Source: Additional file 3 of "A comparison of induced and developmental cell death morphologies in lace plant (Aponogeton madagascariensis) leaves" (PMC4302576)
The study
Lace plant leaves form holes by programmed cell death (PCD) during development. The authors apply heat, salt, acid or base to leaf cells that do not take part in this developmental death ("NPCD" cells, near the veins), film them live, and compare their morphology with developmental PCD.

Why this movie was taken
It is the mildest of three heat shocks (45, 55 and 65°C). A piece of window-stage leaf was held in 45°C distilled water for 10 min, then mounted in distilled water at ambient temperature, sealed, and filmed. Single panel, DIC light microscopy in colour, focused on epidermal cells; no fluorescent marker. Pink is natural anthocyanin in vacuoles of the underlying mesophyll. The caption says transvacuolar strands are marked; no label is visible in the first and last frames. Playback is about 360×, so the 1 min movie covers about 6 h after treatment. No clock or scale bar is visible in those two frames.

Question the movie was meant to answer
How do the appearance and contents of these cells behave after 10 min at 45°C, and do they differ over time?

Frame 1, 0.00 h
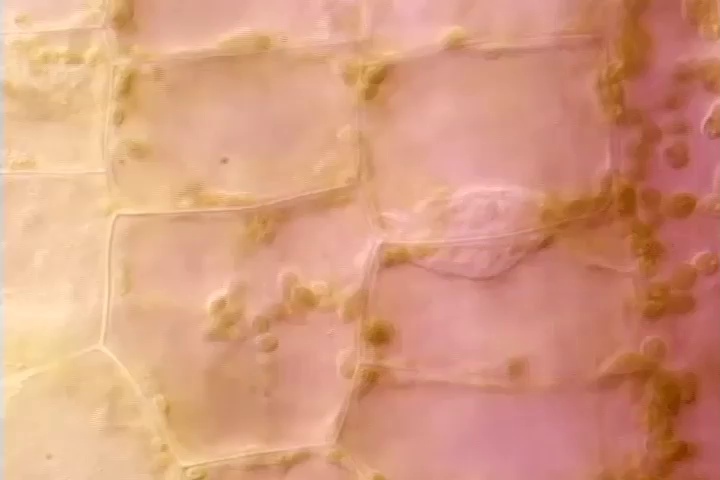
These leaf epidermal cells are mostly vacuole: each is a walled box with a thin layer of cytoplasm pressed outward by turgor, carrying the nucleus and chloroplasts. In healthy plant cells, actin and myosin drive organelles through this layer and along transvacuolar strands, thin cytoplasmic threads crossing the vacuole, while an intact tonoplast and plasma membrane hold in solutes and maintain turgor. Ten minutes at 45°C could disturb membranes, proteins and the cytoskeleton; the experiment asks whether cells not destined for developmental death recover, stay active or die.

At the start of filming, the cells still look structurally intact. Their walls meet in sharp corners, no protoplast has clearly pulled away from its wall, and chloroplasts remain discrete, many lining the cell edges. In one central cell, chloroplasts cluster away from the walls, probably on cytoplasmic strands or around a nucleus, though some could lie in the mesophyll beneath. A granular, lens-shaped body straddles a wall between two neighbours; it may be paired cytoplasmic pockets or nuclei pressed against that wall, or an underlying structure. The mesophyll's anthocyanin gives no clear sign of vacuole rupture. A still cannot show streaming, so viability rests on whether these contents move.

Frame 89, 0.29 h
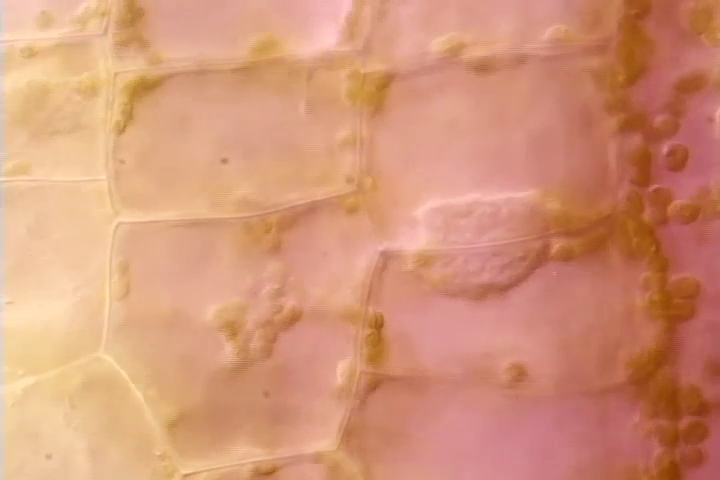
The epidermal cells are still moving their contents about 17 minutes into filming, so these cells appear to have survived the heat so far. In the central cell, the loose chain of chloroplasts that reached toward a side wall gathers into a compact cluster, while chloroplasts along neighbouring walls group, separate and change places. Because different cells rearrange differently while their walls shift only slightly together, specimen drift cannot explain it. Actin–myosin transport through the cytoplasm and its strands is the likely driver, though streaming speed cannot be judged here.

The granular body now looks more like two separate pockets in adjoining cells, weakening the idea of one underlying structure. Their outlines change independently: the upper becomes blunter, while the lower goes from a smooth, tented edge to a rounder, bumpier one. Each is probably a nucleus or thick cytoplasm covered by tonoplast, being reshaped as the strands anchored to it shift. No protoplast clearly leaves its wall, and no vacuole visibly collapses, so turgor and membranes appear to be holding.

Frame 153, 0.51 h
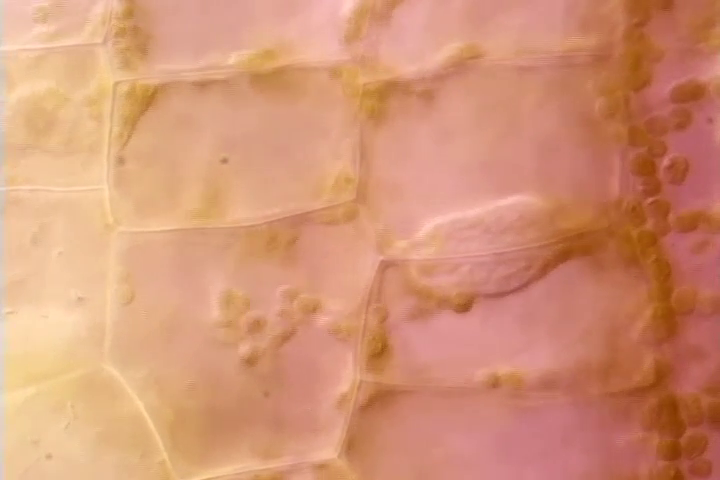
The epidermal cells keep reorganising their cytoplasm half an hour into filming, and the changes look reversible rather than degenerative. In the upper left cell, a fine thread crosses the vacuole, shifts sideways and is gone from view by the end. It is probably a transvacuolar strand that moved, merged with the peripheral cytoplasm or left the focal plane. In the central cell, the chloroplasts split into subgroups, form a chain toward the side wall, then spread into a loose, open group, so the earlier compaction was only temporary.

The paired pockets also change shape again. The lower one loses its bumpy edge and draws out into a smooth taper toward the vein side, while chloroplasts slide along its underside; the upper one becomes lens-shaped. This makes lasting blebbing unlikely and fits cytoplasm under tension from strands, probably actin-based, around a possible nucleus. The protoplasts stay against their walls, so turgor and tonoplast still appear intact.

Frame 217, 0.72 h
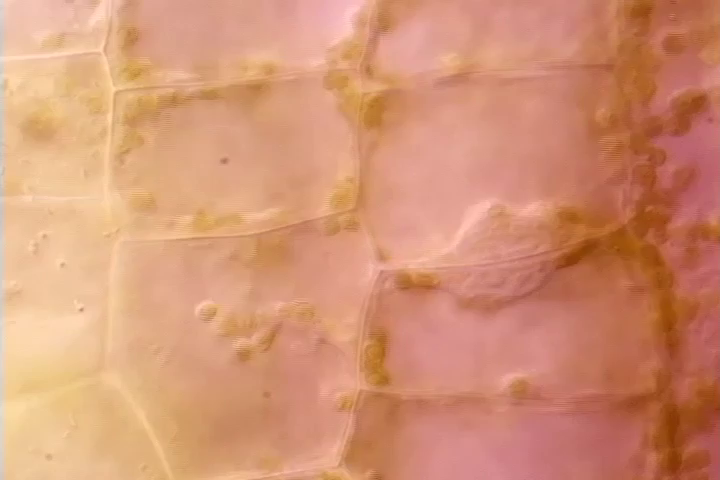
The epidermal cells are still actively redistributing cytoplasm about 43 minutes into filming, with no visible step toward collapse. The paired granular pockets stay opposite each other across their shared wall while their edges are remodelled. The upper one first draws in at the end away from the vein, then rises into a steep, irregular hump with chloroplasts on its crest. The lower one is briefly pulled to a point where chloroplasts sit on its underside, then rounds off again as they leave, some apparently moving toward the cell corner. This suggests a deformable cytoplasmic cover, perhaps around a nucleus, tugged by strands and moving organelles, rather than progressive swelling or blebbing.

In the central cell, chloroplasts again string out toward the side wall, and one separates on the opposite side. The recurring route suggests a persistent strand, probably actin-supported. In the upper left cell, the corner wedge of cytoplasm flattens as chloroplasts spread along the wall. No protoplast visibly retracts, so turgor appears maintained.

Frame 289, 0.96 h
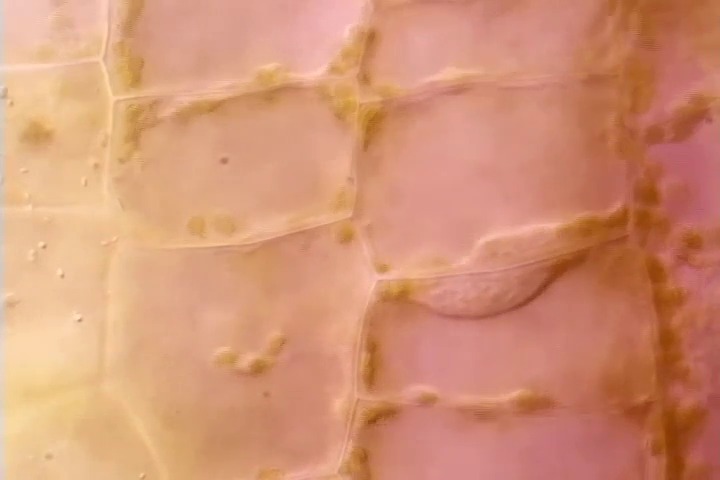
Nearly an hour into filming, the epidermal cells are still transporting organelles, and the paired pockets now behave differently. The upper pocket sinks from its steep hump to a lower dome; chloroplasts then gather along its crest, and it flattens into a low ridge as they lie closer to the vein-side corner. Its cytoplasm is probably being drawn along the wall with them. The lower pocket sheds the chloroplasts on its underside toward the opposite corner, then settles into a smooth lens that changes little. That steadier shape could be a nucleus under a thin cytoplasmic cover, but DIC alone cannot confirm it.

In the central cell, the chain toward the side wall turns hazy chloroplast by chloroplast until only a small curved group stays sharp. That cell's far wall has been blurred since about half an hour, so the view now catches a different depth; the missing chloroplasts and their strand have probably left focus rather than dispersed.

The upper left cell shows a rounded inner contour, with chloroplasts still outside it in the upper corners. This fits a tonoplast bordering corner cytoplasm, perhaps seen at a different depth, better than protoplast retraction. No vacuole visibly collapses.

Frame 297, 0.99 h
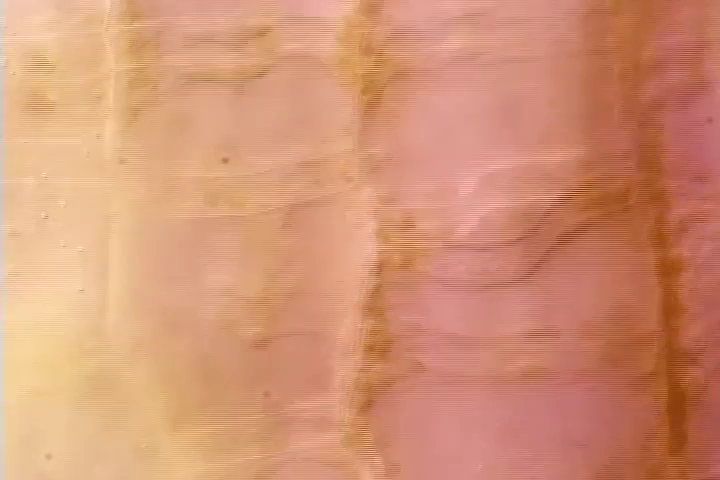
The epidermal cells keep carrying chloroplasts over this roughly two-minute interval, but the abrupt displacement at its end is not a cell response. The whole tissue jumps together and smears while specks on the optics stay put, so the specimen or stage moved; apparent wall bending or doubled pocket edges should not be read as plasmolysis or collapse.

Before that jump, organelles move independently in several cells. In the central cell, the curved chloroplast group loses its raised arm and becomes a short, flatter row. Along the wall beneath the lower pocket's cell, one chloroplast slides stepwise toward the corner away from the vein while its neighbour barely moves. In the upper left cell, chloroplasts along the top wall gather into a denser clump. Such selective movement fits continuing actin–myosin transport, probably still energy-dependent.

Both granular pockets largely hold their shape until the jump, supporting the lower one's recent stability. Membrane integrity cannot be judged from the smeared moment itself.

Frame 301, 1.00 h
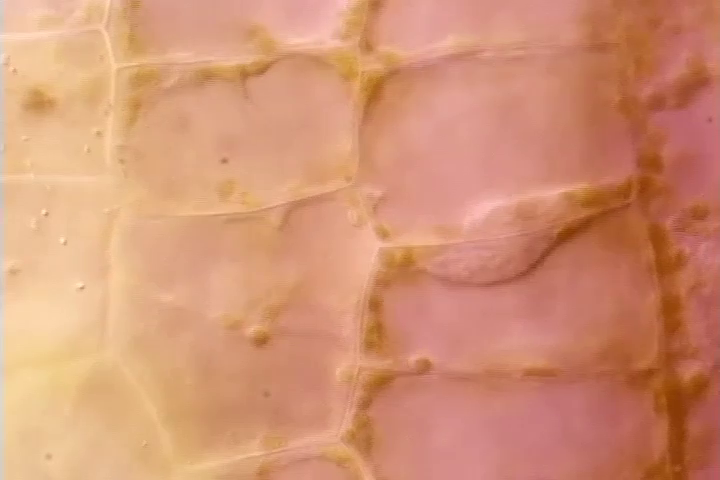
The epidermal cells come through the jolt structurally intact: once the smear clears, walls again meet at sharp corners, and no protoplast has pulled away or vacuole collapsed. Well under a minute has passed and focus may have shifted, so newly visible detail should not be read as new cell behaviour.

The granular pockets remain paired across their shared wall. The lower one is still a smooth lens tapering toward the vein, with fine granules inside, which fits a nucleus or thick cytoplasm beneath an intact tonoplast.

In the central cell, a few chloroplasts sit at a junction from which a thin line runs toward the side wall and a fainter one runs the opposite way. These are probably transvacuolar strands, supporting the idea that the strand was still present while out of focus. Small cytoplasmic tents projecting from the upper left and central cells' walls look like the bases of other strands.

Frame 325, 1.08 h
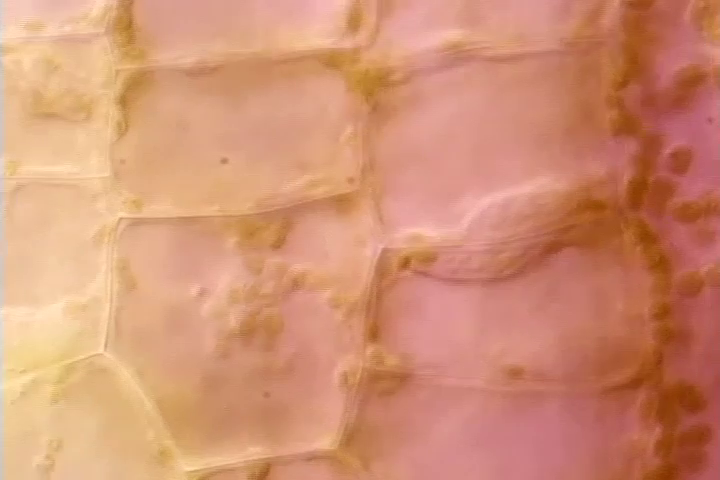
The epidermal cells keep remodelling their strands and moving chloroplasts until, just before the end, a refocus brings another depth into view. In the upper left cell, the cytoplasmic tent hanging from the top wall shrinks back and its chloroplasts spread toward the corner, probably because a strand anchored there detached or slid away. In the central cell, the chloroplasts at the strand junction line up into a short row while the thread to the side wall changes angle and then fades. The upper pocket gains chloroplasts along its vein-side crest as the lower lens stays steady.

The large chloroplast cluster that appears in the central cell within one step, together with that cell's far wall sharpening, was probably already there, in cytoplasm at another depth or in mesophyll beneath. Chloroplasts can therefore leave the thin focal slice without leaving the cell. Both pockets remain granular at this depth, which fits thick bodies, possibly nuclei with cytoplasm. No protoplast visibly retracts.

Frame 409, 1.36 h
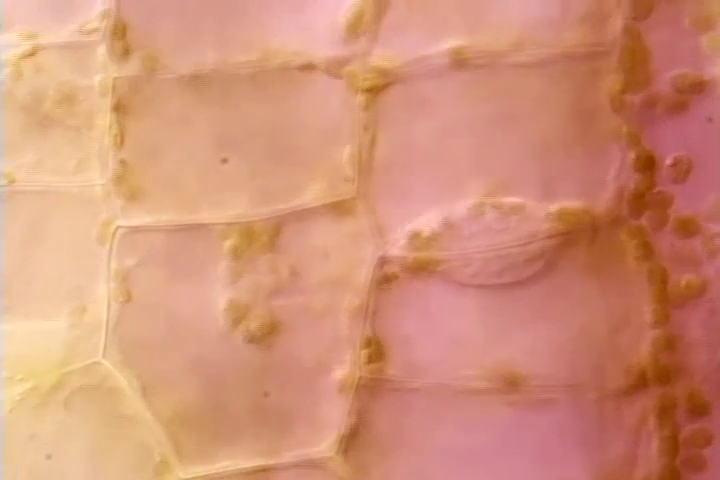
The epidermal cells are still streaming about 80 minutes into filming, and chloroplast traffic is again reshaping the cytoplasm around the paired pockets. In the upper pocket, a file of chloroplasts first projects from the vein-side crest, then spreads along it. The steep hump lowers into a broad dome reaching away from the vein, with chloroplasts at both ends. This fits cytoplasm flowing over a more solid core, possibly a nucleus. The lower pocket ends its steady phase, losing its vein-side taper and rounding into a compact, smooth lens, perhaps because strand tension on that side eased.

In the central cell, the large cluster repeatedly opens into rings and regroups. It ends as a small clump, separate from a group near the upper wall that barely moves. The mobile part therefore probably lies in this cell's own strands rather than in mesophyll, although focus still limits what is seen. Nearer the vein, a corner wedge of chloroplasts rises briefly and sinks back. No protoplast visibly retracts, so turgor appears to hold.

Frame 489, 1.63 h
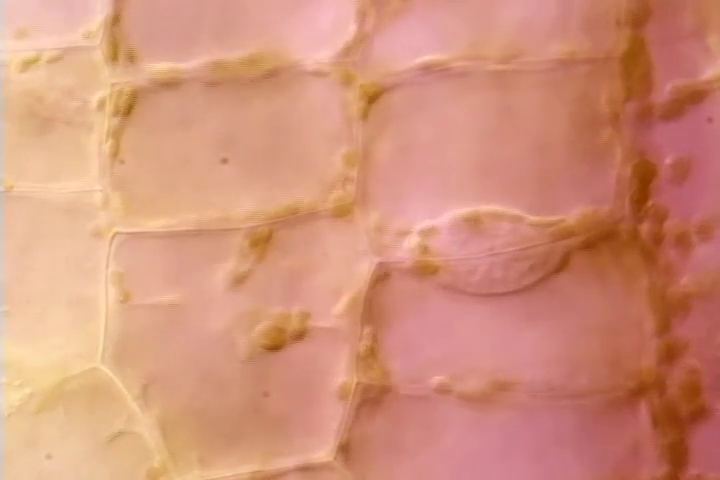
The epidermal cells are still streaming nearly 100 minutes into filming, and the central cell gives the clearest evidence yet that its chloroplasts ride on strands. Its lower clump opens into a loose ring, sends a chain toward the side wall and leaves outlying chloroplasts there. These then rejoin the clump, which ends compact, with a thin thread running to a small cytoplasmic tent on that wall. The thread is probably a transvacuolar strand under tension, with actin–myosin carrying chloroplasts both ways along it. The upper-wall group, which I had called nearly still, narrows and stretches into the cell, so it too probably belongs to this cell's cytoplasm.

In the lower pocket's cell, a corner wedge of chloroplasts broadens, then partly shrinks, while the lens stays smooth and granular and gains a chloroplast at its vein-side edge. The upper pocket's crest clears to a smooth outline as chloroplasts move off it, again suggesting traffic over a firmer core. No protoplast visibly retracts.

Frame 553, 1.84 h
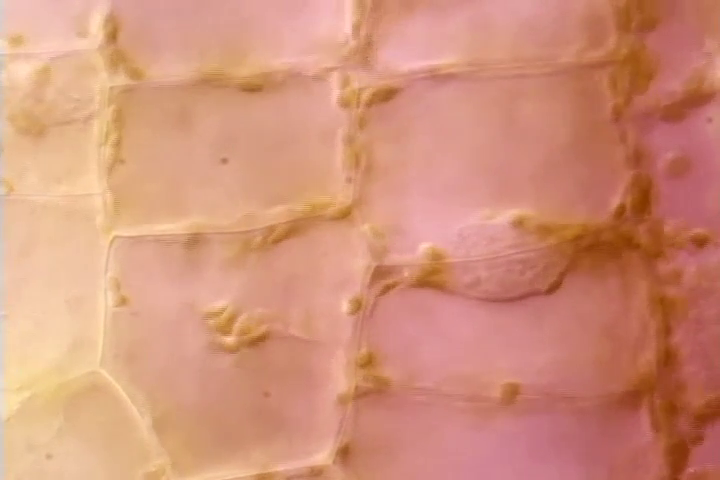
The epidermal cells are still streaming 110 minutes into filming, and the central cell's strands can evidently carry chloroplasts away from the vein as well as toward it. While a thread briefly spans from the clump to the vein-side wall, chloroplasts line up on the clump's far side. The clump stretches toward them, then regroups farther from that wall as the thread becomes curved and oblique. Shifting tension among several strands, probably with actin–myosin transport, would explain this. The upper-wall group folds back along its wall, and a short-lived thread rises from the lower wall of the upper left cell.

In the lower pocket's cell, chloroplasts collect in the corner away from the vein, and a rounded contour now runs past them to the granular lens. This is probably tonoplast over a cytoplasmic wedge, since chloroplasts fill the gap, rather than plasmolysis. The upper pocket loses its smooth dome as chloroplasts gather at both ends, yet its granular core persists, consistent with a nucleus. No vacuole visibly collapses.

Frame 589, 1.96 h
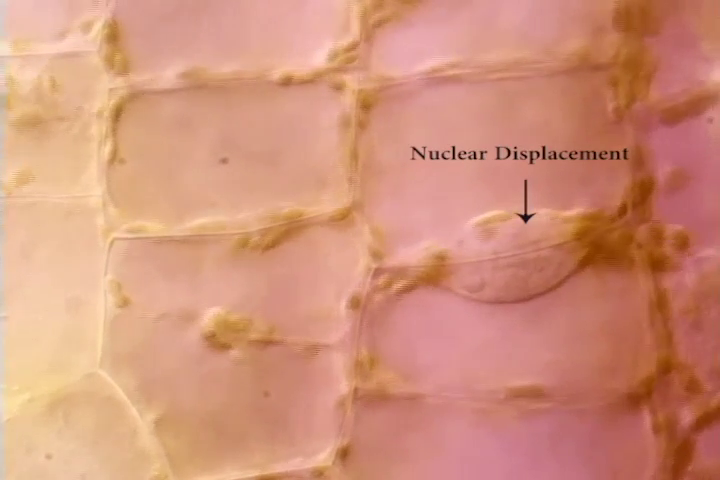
The authors' label now marks the upper granular pocket as "nuclear displacement", supporting the idea that this body contains a nucleus which the living cytoplasm can move. Over these seven minutes it reshapes more than it travels, but the change points toward the vein. Its flank away from the vein draws back slightly, while the dome becomes smoother and fuller on the vein side, as chloroplasts clear from that flank and collect in the vein-side corner; one stays stretched along the crest. Moving cytoplasm is probably nudging the nucleus, in plants usually an actin–myosin process, although a shifting cover alone could look similar.

Across the wall, the lower lens holds its place as the chloroplast at its vein-side edge slips toward the corner. A round inclusion becomes clear at its other end, perhaps a nucleolus or a vesicle in the surrounding cytoplasm.

In the central cell, the clump loops briefly, then compacts as its thread to the vein-side wall straightens and thickens, with chloroplasts drawn onto its base, consistent with a strand under tension. No protoplast visibly retracts.

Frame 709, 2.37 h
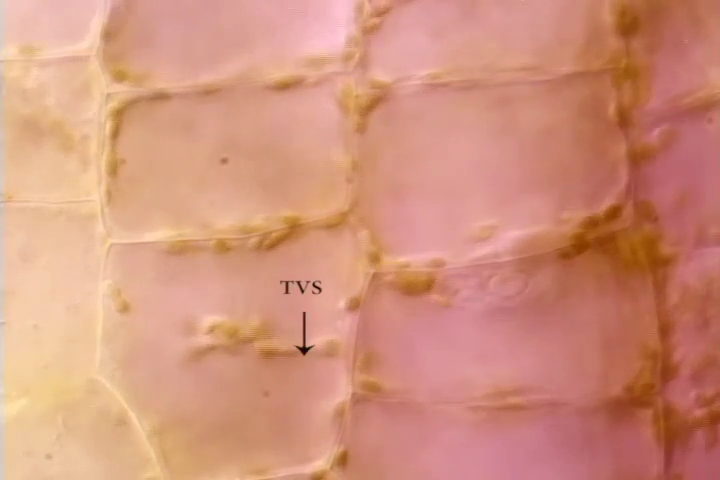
The epidermal cells are still streaming 2.4 hours into filming, and the upper pocket, labelled for nuclear displacement, retreats along the shared wall toward the vein. Its flank away from the vein empties first, by about 2.0 h, its middle by about 2.25 h, and what remains is a low ridge nearest the vein beneath shifting crest chloroplasts. This ordered, one-way emptying fits a nucleus carried along the wall with its cytoplasm, probably by actin–myosin, and weakens my idea of a fixed core.

The lower lens reveals two round inclusions and keeps its depth until about 2.25 h; its edge then fades from the vein side within a few minutes, leaving mainly two ring-like bodies. The larger is about twice as wide as a chloroplast, a plausible nucleus, whereas the lens is too long for one and is probably mostly cytoplasm. Focus is drifting, as the central cell's blurring far wall shows, so the fading cannot be read as cytoplasm loss or tonoplast rupture.

In the central cell, the authors' "TVS" label confirms the transvacuolar strand. Its thread slants, straightens, then carries chloroplasts nearly to the vein-side wall, probably by actin–myosin transport. No protoplast visibly retracts.

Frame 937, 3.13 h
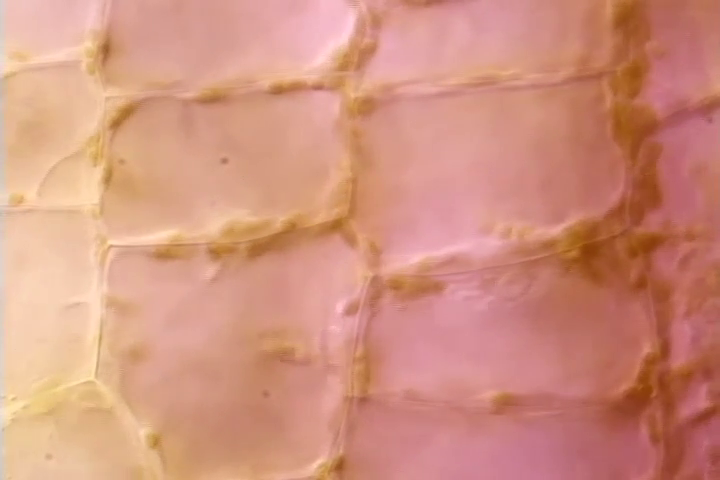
The epidermal cells are still streaming past three hours, and the central cell's chloroplast clump proves to be held by strands on both sides. Around 2.5–2.6 h, the authors add a second, unlabelled arrow where a thin thread runs from the clump to the wall away from the vein, while the "TVS" strand spans to the vein-side wall. The far thread then slants and is lost from view, and the chain shortens into a clump nearer the vein-side wall, fitting actin–myosin transport under unequal tension. The clump then fades, by dispersal or loss of focus.

The lower lens, tapering toward the vein, reappears in one step near 2.6 h, just as the central cell's far wall sharpens. This is a refocus, so its cytoplasm had not drained away. Its larger ring-like inclusion stays beside the wall throughout, consistent with a nucleus. The upper pocket rises more gradually, beginning before that step, as a pale body edged by chloroplasts, then flattens by 2.9 h, so its reshaping is at least partly real.

In a small cell farthest from the vein, a curved line now cuts across a corner; it is probably a strand or tonoplast edge, but local protoplast retraction cannot be excluded. Elsewhere, protoplasts show no clear retraction.

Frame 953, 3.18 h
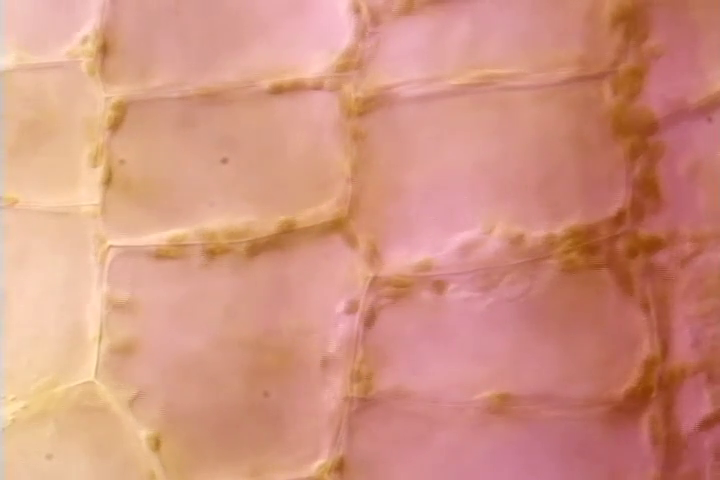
The epidermal cells are still streaming over these three minutes, and the possible retraction I raised in the small cell farthest from the vein now looks unlikely. Its curved line disappears within about two minutes, leaving an ordinary corner, which fits a strand detaching, merging with peripheral cytoplasm or leaving focus better than a shrunken protoplast refilling. Slight refocusing is possible, because the ring-like inclusion in the lower pocket sharpens at the same moment.

The upper pocket's low ridge meanwhile heaps up into a lumpy granular mound at its end away from the vein, probably cytoplasm flowing back along the shared wall. In the upper left cell, chloroplasts curved across a corner gather against the side wall, so that rounded contour probably followed a temporary cytoplasmic wedge. In the central cell, the clump thins into a faint streak reaching the vein-side wall, then fades, consistent with transport along the strand or loss of focus. The lower pocket's cell regroups chloroplasts in its vein-side corner, while the ring-like body, perhaps a nucleus, stays put. No vacuole visibly collapses.

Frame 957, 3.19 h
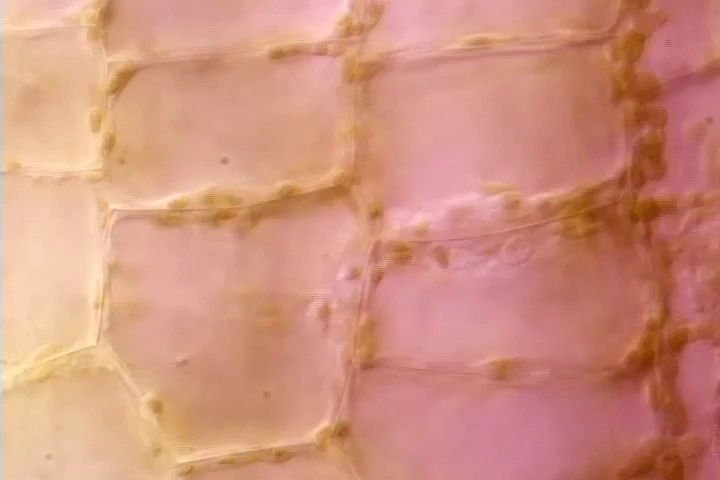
The epidermal cells show no clear new response in under a minute: the tissue shifts as a unit while specks on the optics stay fixed, and the focus changes too. The shift brings the central cell's lowest wall into view, with its protoplast still lying against it, so turgor appears to hold there as well.

The upper pocket remains the lumpy, granular mound that had already risen on the shared wall, looking only somewhat bulkier at this depth. Across the wall, the ring-like inclusion keeps its position, still consistent with a nucleus or a large vesicle.

In the central cell, a cytoplasmic tent with a chloroplast near its tip stands out from the vein-side wall. It is probably the base of the labelled strand, so the streak's fading need not mean the strand was dismantled. The upper left cell's rounded lower corner now looks sharper, which refocusing could explain without any protoplast movement.

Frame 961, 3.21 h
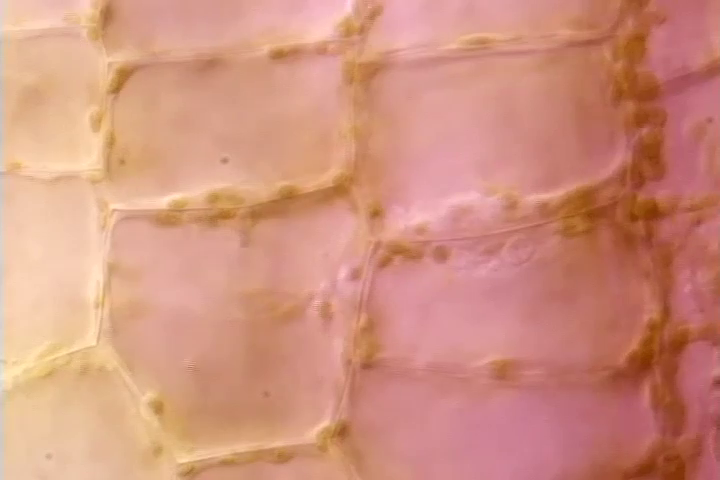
The epidermal cells resume visible organelle transport within about a minute of the shift, while their walls now stay in place. In the central cell, a blurred band of chloroplasts extends to the chloroplast-bearing tent on the vein-side wall. This fits chloroplasts travelling along the labelled strand and supports the idea that the strand outlasted its fading, although a small focus change could sharpen the band. A short projection also becomes clearer below that cell's upper wall, probably another strand base.

In the lower pocket's cell, chloroplasts regroup along the shared wall at the corner away from the vein, while the ring-like inclusion holds its position. The chloroplast wedge in the opposite, vein-side corner barely changes, so movement is selective, as expected of actin–myosin transport. The upper pocket stays granular and bulky, with only minor shuffling of chloroplasts along its crest. No protoplast visibly retracts.

